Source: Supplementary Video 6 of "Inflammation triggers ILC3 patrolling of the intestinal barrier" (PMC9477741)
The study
The authors use intravital two-photon microscopy in anaesthetised mice to follow group 3 innate lymphoid cells (ILC3s) in the small intestine, and test what signals and other immune cells do to their behaviour.

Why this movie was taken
It shows ileum villi of a Rag2−/− RorcGFP Il22TdT mouse, which has no T or B cells of its own, two weeks after intravenous transfer of T cells from ActbECFP mice. No inflammatory stimulus is mentioned. Green (GFP) marks Rorc-expressing ILC3s; red (TdTomato) reports Il22 expression, so ILC3s with both can look yellow or orange; blue (CFP) marks the transferred T cells. Left: overview of several villi with two boxes. Right: enlargements of boxes 1 and 2, chosen to highlight ILC3s. Frames are 2D projections of a z-stack, typically 40–60 µm thick with 7-µm steps, taken typically every 60 s. Scale bar 50 µm; a clock starts at 00:00. A title card precedes the movie.

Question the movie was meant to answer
How do ILC3s, with or without Il22 expression, behave in villi when T cells are present?

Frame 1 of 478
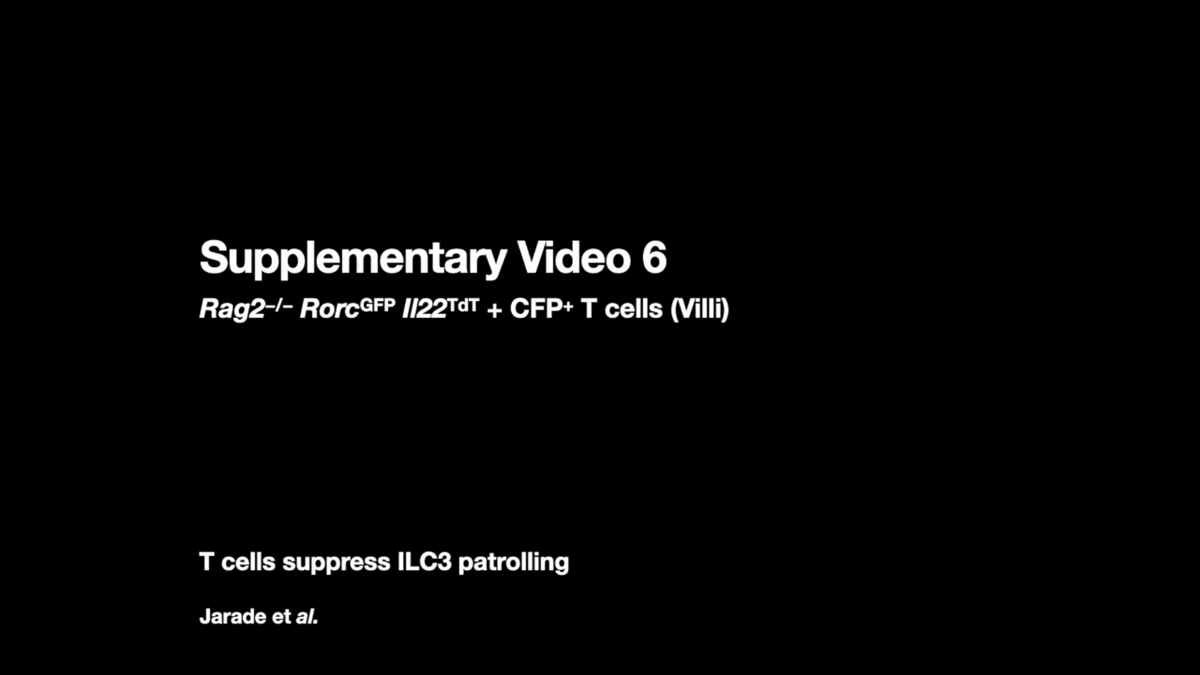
ILC3s are tissue-resident lymphocytes that depend on RORγt, the product of Rorc. In the villus they lie in the lamina propria, the core of stroma, capillaries and a lacteal beneath a single layer of epithelium. From other work, myeloid cells that sense microbes release IL-23 and IL-1β, which drive ILC3s to make IL-22. Epithelial cells answer through STAT3 with antimicrobial proteins and repair. Also from other work, mice lacking adaptive lymphocytes tend to have overactive ILC3s, partly because T cells normally limit the microbial and IL-23 stimulus.

This experiment restores that missing partner. The Rag2−/− host has no T cells of its own, and the donor T cells carry CFP rather than the Rorc reporter, so GFP should mark ILC3s without contamination by Th17 cells. TdTomato reports Il22 expression, not secretion, and may outlast it. Two weeks gives donor cells time to expand and reach the gut, so ILC3s can be tested for crawling through the villus or holding position.

No tissue is visible yet: the title card gives only the genotype and the authors' conclusion that T cells suppress ILC3 patrolling. The state of the cells is therefore unknown, and testing suppression will need a comparison with villi lacking T cells.

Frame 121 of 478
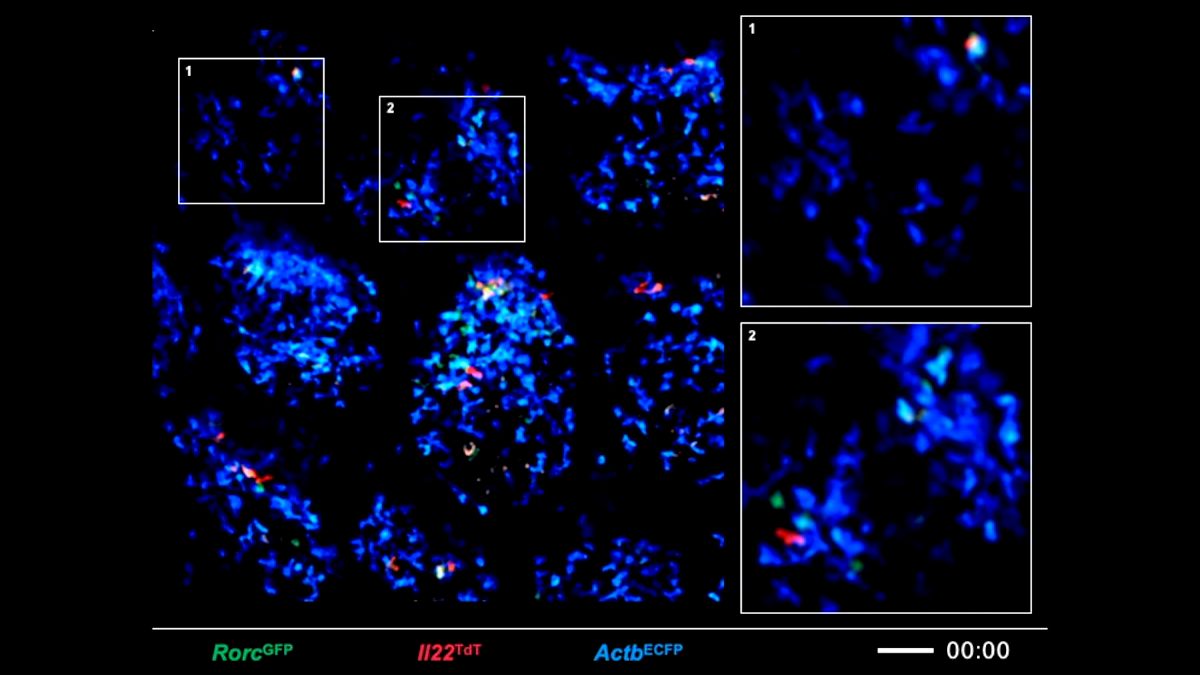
Donor T cells have colonised the villi, so the ILC3s now share the lamina propria with a dense lymphocyte population: CFP-positive cells pack most villus cores, though box 1 is still sparse, and greatly outnumber cells carrying the ILC3 reporters. From other work, T cells placed in Rag-deficient hosts divide vigorously in response to commensal antigens (PMC6116856), and gut-homing receptors such as α4β7 and CCR9 bring T cells to the small intestine. That expansion probably explains the crowding.

Il22 expression is common among the few host cells that carry a reporter. TdTomato-positive cells, some with GFP, are at least as numerous as the GFP-only cells that can be made out, and lie singly or in small groups, including a cluster at one end of the central villus; box 2 holds a strongly TdTomato-positive cell near GFP-only cells. TdTomato with little GFP may mean low Rorc expression. Dim GFP could be missed under CFP, and spillover or projected overlap could make a T cell look GFP-positive, so these proportions are rough.

This is 00:00, so neither motility nor a T cell effect on Il22 can be judged yet.

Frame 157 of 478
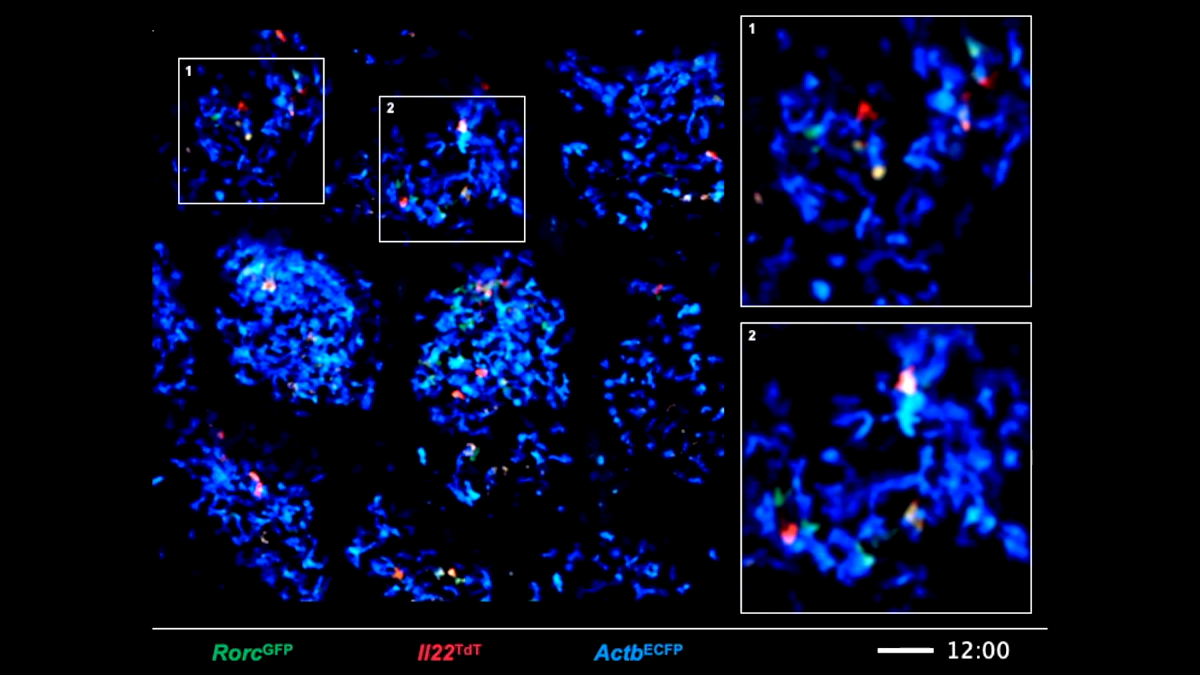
Most ILC3s are holding their neighbourhoods while remaining mechanically active, but one Il22-expressing cell makes a real excursion. In box 2 a double-positive cell stays in place from 02:00 to 12:00 while its outline changes, and GFP-only cells nearby shift little. The TdTomato-positive cell beside them crawls almost 30 µm, two to three cell lengths, past a GFP-only neighbour by 06:00 and is back near its starting point by 10:00. It dims on the way back, so that this is one cell throughout is likely rather than certain. In box 1 another TdTomato-positive cell stretches by 06:00, rounds up by 08:00, then shifts only about a cell length. Most cells therefore fit actin-driven probing or adhesion to stroma without sustained crawling, while T cell-filled tissue still permits a round trip. The double-positive cell stays and the TdTomato-positive one travels, so Il22 expression alone does not separate mobile from stationary cells.

The T cell network rearranges from frame to frame, suggesting that many T cells move, although they are too crowded to track. Their density could restrain ILC3s physically, but lower IL-23 or inflammatory signalling is as plausible; the movie cannot separate these.

Several ILC3s appear in both boxes by 02:00 as more T cells also come into view, so a depth shift is likelier than recruitment or new Il22 expression. The TdTomato signal brightening beside T cells in box 2 after 06:00 is similarly ambiguous.

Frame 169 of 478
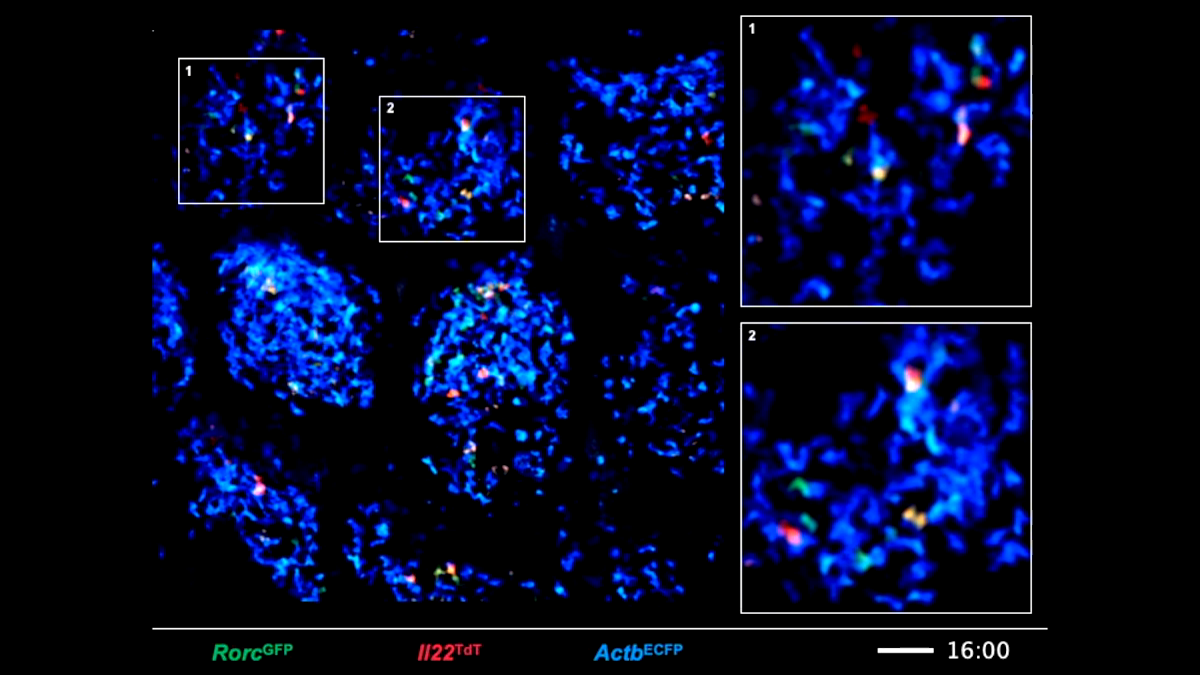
The ILC3s remain anchored but continue to reshape, while the T cells around them are more dynamic. In box 1 a double-positive ILC3 holds its site from 12:00 to 16:00, keeping nearly the same outline as the T cell pattern around it changes substantially. In box 2 the double-positive cell changes from upright to two-lobed without leaving, and its GFP-only neighbours shift by at most about a cell length. A TdTomato-positive cell in box 1 draws out at 15:00 and is more compact again by 16:00, so its cytoskeleton is active but produces little net travel.

T cell movement in the same villi argues against a general loss of motility from anaesthesia or poor perfusion. Crowding is harder to exclude: T cells take up about as much of the space around the stationary box 1 cell as around the box 2 cell. Adhesion or a weaker drive to migrate is equally plausible.

The fading TdTomato-positive cell in box 1 probably moved in depth, because TdTomato is too stable to vanish in minutes. The bright TdTomato-positive cell in box 2 stays against CFP signal, which could be lasting contact or projected overlap.

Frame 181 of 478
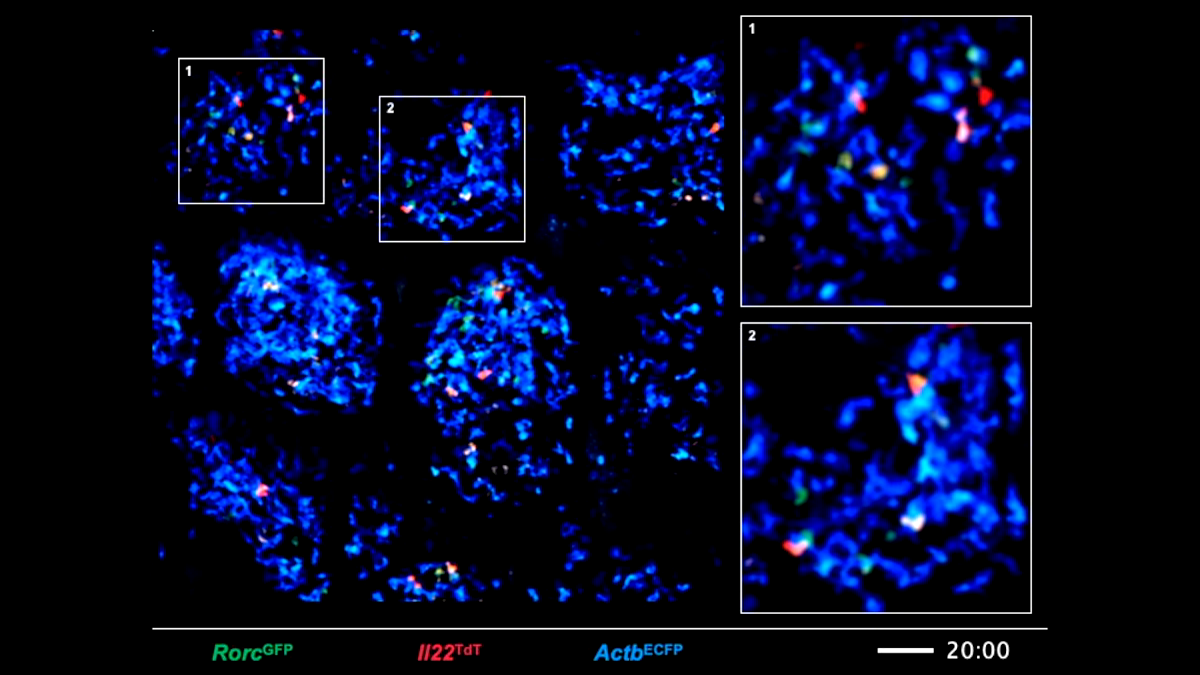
The ILC3s keep their posts through another four minutes, and their movement consists of shape change and small excursions. In box 2 the TdTomato-positive cell branches at 17:00, stretches outward at 18:00, then draws back beside its GFP-positive neighbour by 20:00. Its centre shifts by less than a cell length, far less than on its earlier round trip of almost 30 µm, so the same cell can switch between crawling and probing on the spot, probably as its adhesion changes. In box 1 the double-positive cell does not leave its site, while a TdTomato-positive cell near the GFP-positive cells shifts only about a cell length.

T cells keep changing position around these stationary cells. CFP signal covers the double-positive cell in box 2 from 18:00 and comes and goes over the upper TdTomato-positive cell, consistent with brief serial contacts or T cells passing above or below, and less so with one lasting contact. That upper cell also looks orange where CFP is low, with a GFP share between those of the double-positive cell and its mostly TdTomato-positive neighbour, so it probably expresses Rorc too.

The faded box 1 cell has brightened in place, supporting a depth shift rather than loss of Il22 expression.

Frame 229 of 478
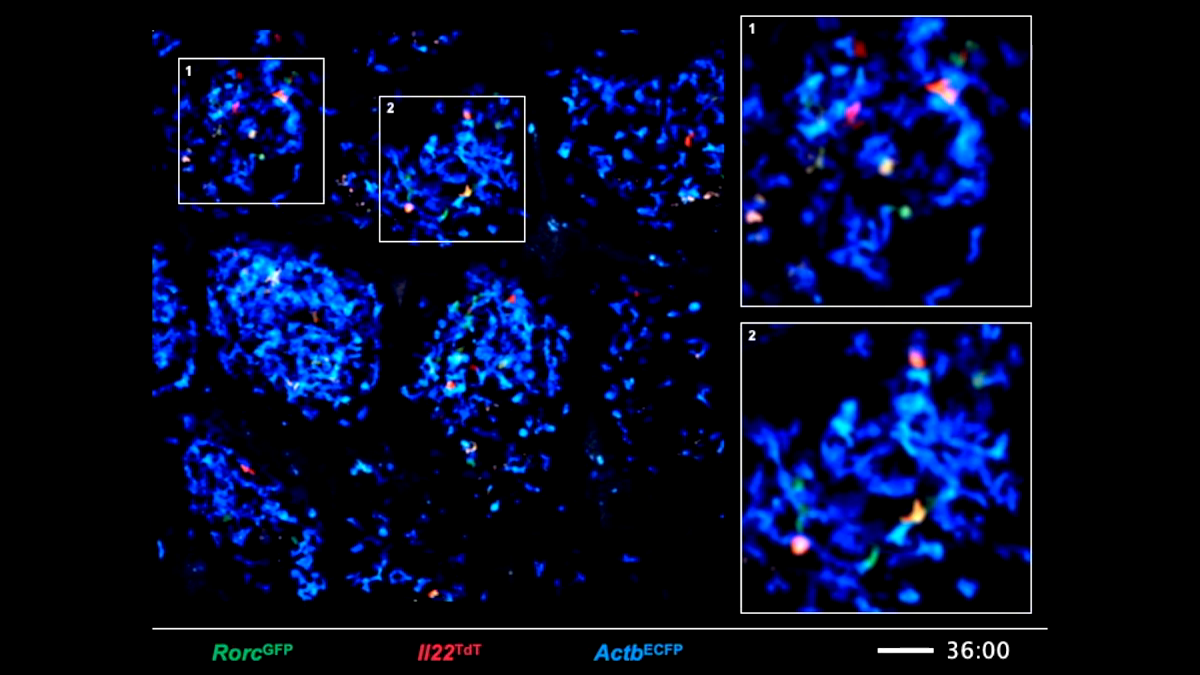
Over 16 more minutes, most ILC3s remain in small territories, though some end away from their starting point. In box 2 the double-positive cell keeps its site while reshaping from compact to crescent-like, and the lower TdTomato-positive cell rounds up beside its GFP-positive neighbours. The upper TdTomato-positive cell ends about one cell length, roughly 11 µm, away, while cells below it hold place, so tissue drift is an unlikely cause.

In box 1 a GFP-positive cell with little TdTomato shifts about 13 µm, mostly from 24:00 to 30:00, then stays compact. A TdTomato-positive cell at the other side of that villus also stretches from about 24:00, and its signal ends nearly 20 µm away by 36:00; it shows two lobes on the way, so two cells may be involved. Another, quiet since 19:00, begins to leave its place after 33:00 toward the double-positive cell. These cells can crawl, with or without Il22 expression, but slowly and over short distances. Intermittent adhesion or weak directional cues could explain this.

CFP signal slides off the double-positive cell in box 2 by 34:00–36:00, favouring transient T cell apposition or overlap. Brightening and fading elsewhere fit depth changes better than altered Il22 expression.

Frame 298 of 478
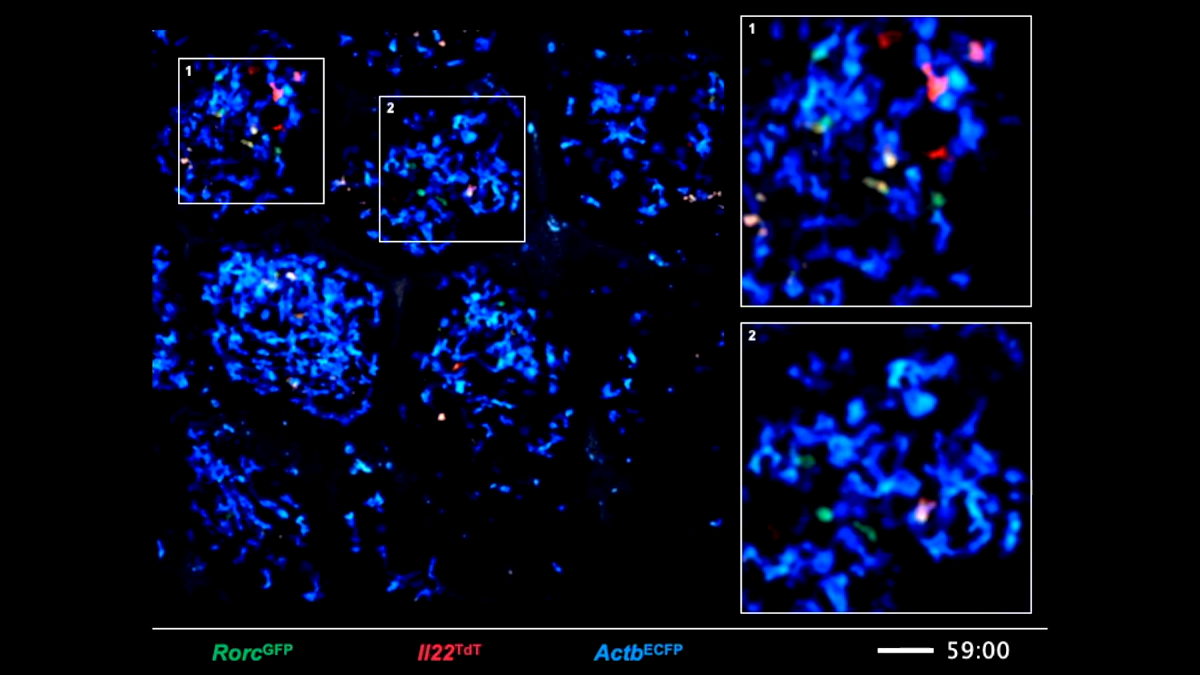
Most ILC3s still hold their sites, but one Il22-expressing cell in box 1 crosses the villus in a sustained crawl with a stop at another ILC3. This TdTomato-positive cell leaves its place near the T cells, covers about 16 µm between 36:00 and 44:00, and comes up against the double-positive ILC3. It stays there for roughly ten minutes, bending around its neighbour, then sends out a process at 53:00, lets go and travels nearly two cell lengths by 57:00 before slowing. By 59:00 it lies about 44 µm from where it was at 36:00, while the double-positive cell has shifted only about 3 µm, so tissue drift cannot explain it. The pause suggests adhesion to that cell or to the stroma it sits on, followed by release and repolarised actin, perhaps along a local cue; projection alone could also make them appear to touch. With little GFP, the crawler may be a Rorc-low ILC3 or another Il22-expressing host cell. T cell-filled villi therefore permit directed travel, though few cells show it.

In box 2 the double-positive cell reshapes in place, while a GFP-only cell below moves about 13 µm after 52:00, so late movement is not confined to Il22-expressing cells. The lower TdTomato-positive cell extends at 54:00, then shrinks and almost disappears by 59:00; the upper one dims abruptly at 45:00 and is gone by 51:00. TdTomato-positive cells fade in other villi too, suggesting a depth shift rather than Il22 shutdown, although these cells could also have crawled out of the imaged volume.

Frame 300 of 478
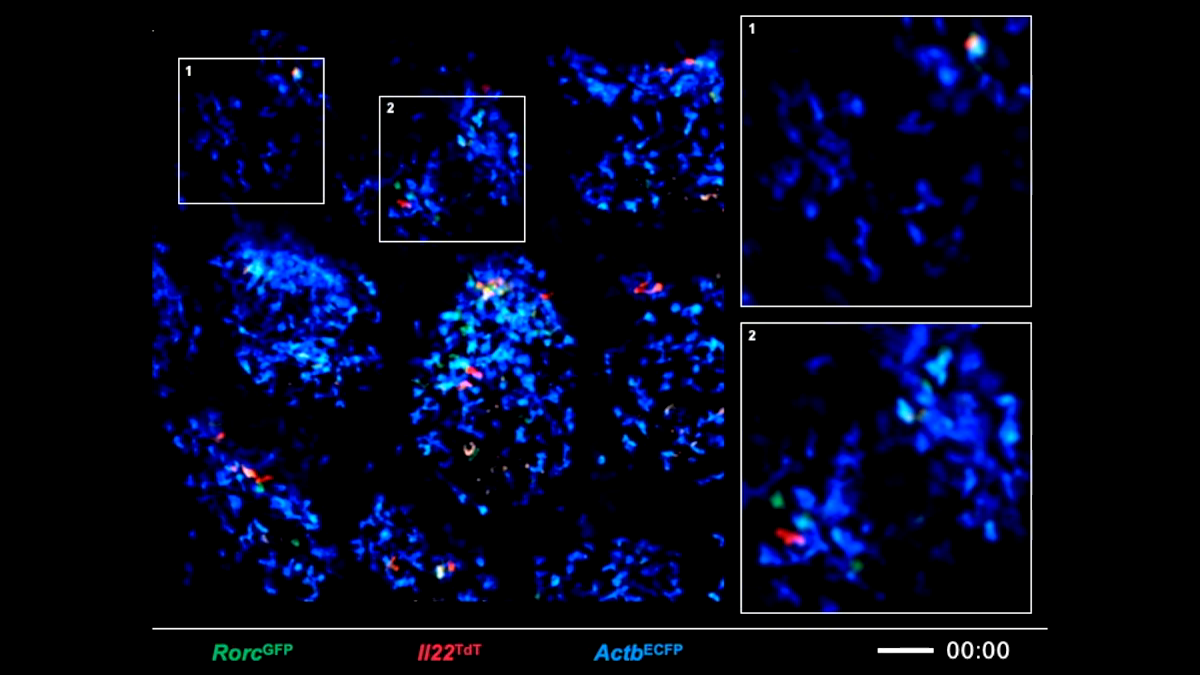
The ILC3s and T cells have not reorganised here. The clock returns from 59:00 to 00:00 and the opening arrangement reappears exactly, including the TdTomato-positive cluster at one end of the central villus and the TdTomato-positive cell beside GFP-only cells in box 2. This is the first scene of the same hour shown again, so anything that repeats is not independent evidence.

Setting the two ends side by side does test the reading of the hour. The start has several TdTomato-positive cells in the central and lower villi that are sparse or absent at 59:00, and CFP-positive T cells thin out in many of the same places. In the central villus CFP coverage falls from about 36% to 21%, and the GFP-only cells decline along with the TdTomato-positive ones, while box 1 gains both lymphocyte populations. Such joint changes fit villi shifting in depth better than Il22 shutdown or selective ILC3 migration. One lower villus loses almost all TdTomato yet keeps most of its T cells, so some departures cannot be excluded. The conclusion that most ILC3s hold their sites therefore applies only to cells that stayed in the imaged volume; those lost from view cannot be called stationary or motile.

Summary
ILC3s live in the villus core and make IL-22, which in other work supports epithelial defence and repair. Here they share that space with donor T cells, which already fill most villi at 00:00. Most ILC3s that can be followed keep small territories. The double-positive cells in boxes 1 and 2 hold their sites while the box 2 cell repeatedly changes shape, suggesting active cytoskeletons and local adhesion. The T cell pattern around them keeps changing, so motility is not generally lost.

Exceptions occur. In box 2 the lower TdTomato-positive cell makes a round trip of almost 30 µm each way between 00:00 and 10:00, then stays put, and the upper one creeps about 17 µm between about 10:00 and 43:00. In box 1 another TdTomato-positive cell crawls about 16 µm to the double-positive ILC3 between 36:00 and 44:00, pauses there, and leaves by about 54:00; GFP-positive cells with little or no TdTomato also shift about 13 µm in each box. Changing depth probably explains many appearances and losses, rather than altered Il22 expression. At frame 300 the clock returns to 00:00 and the same hour replays.

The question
Partly answered. With T cells present, most trackable ILC3s reshape or make short excursions rather than patrol, whether or not they express Il22 (frames 157, 181 and 229). TdTomato-positive objects followed for at least five minutes in the first half hour move a median of about 2.5 µm net in five minutes. The longest trips (frames 121–151 and 229–298) involve TdTomato-positive cells with little GFP, but GFP-only cells are too few and depth changes too common to show that Il22 expression predicts motility.

This movie contains no T cell-free villus. In the companion movie of villi without T cells (Supplementary Video 5), the same measure gives about 9 µm, and cells carrying GFP differ similarly. That fits the title card's claim that T cells suppress patrolling, although it compares one movie with one other. In the companion movie with T cells plus flagellin (Supplementary Video 7), TdTomato-positive cells move at an intermediate speed, so T cell presence alone need not fix ILC3s in place. From other work, ILC3s lacking CD4 T cells show persistent IL-23-driven STAT3 activation (PMC8836863), so a weaker IL-23 drive is a plausible mechanism. Neither contact nor cytokine signalling is manipulated here.

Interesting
1. CFP signal persists for the hour at one site in box 2 while the neighbouring TdTomato-positive cell creeps away. A sessile T cell, perhaps held by an antigen-presenting cell, is possible; so is one site occupied by successive T cells. Persistence is fairly certain, cell identity is not. Sparse photoconversion of T cells with CD11c labelling would test this.

2. The late crawler in box 1 comes up to a double-positive ILC3, stays against it for about ten minutes, then leaves it in place. This could be a specific ILC contact, adhesion to the stroma beneath both cells, or chance overlap in the projection. The approach, pause and separation are fairly certain, the cause unknown. Tracking in 3D with integrin or chemokine-receptor blockade would help.

3. Some TdTomato-positive cells show little GFP, including the two that travel farthest. They may be Rorc-low ILC3s, former ILC3s or another Il22-expressing host lineage; weak GFP detection or TdTomato outlasting expression also fits. If they are a separate lineage, their crawling says little about ILC3 patrolling. Confidence is low. Rorc fate-mapping, RORγt staining and sorted-cell sequencing could distinguish these.

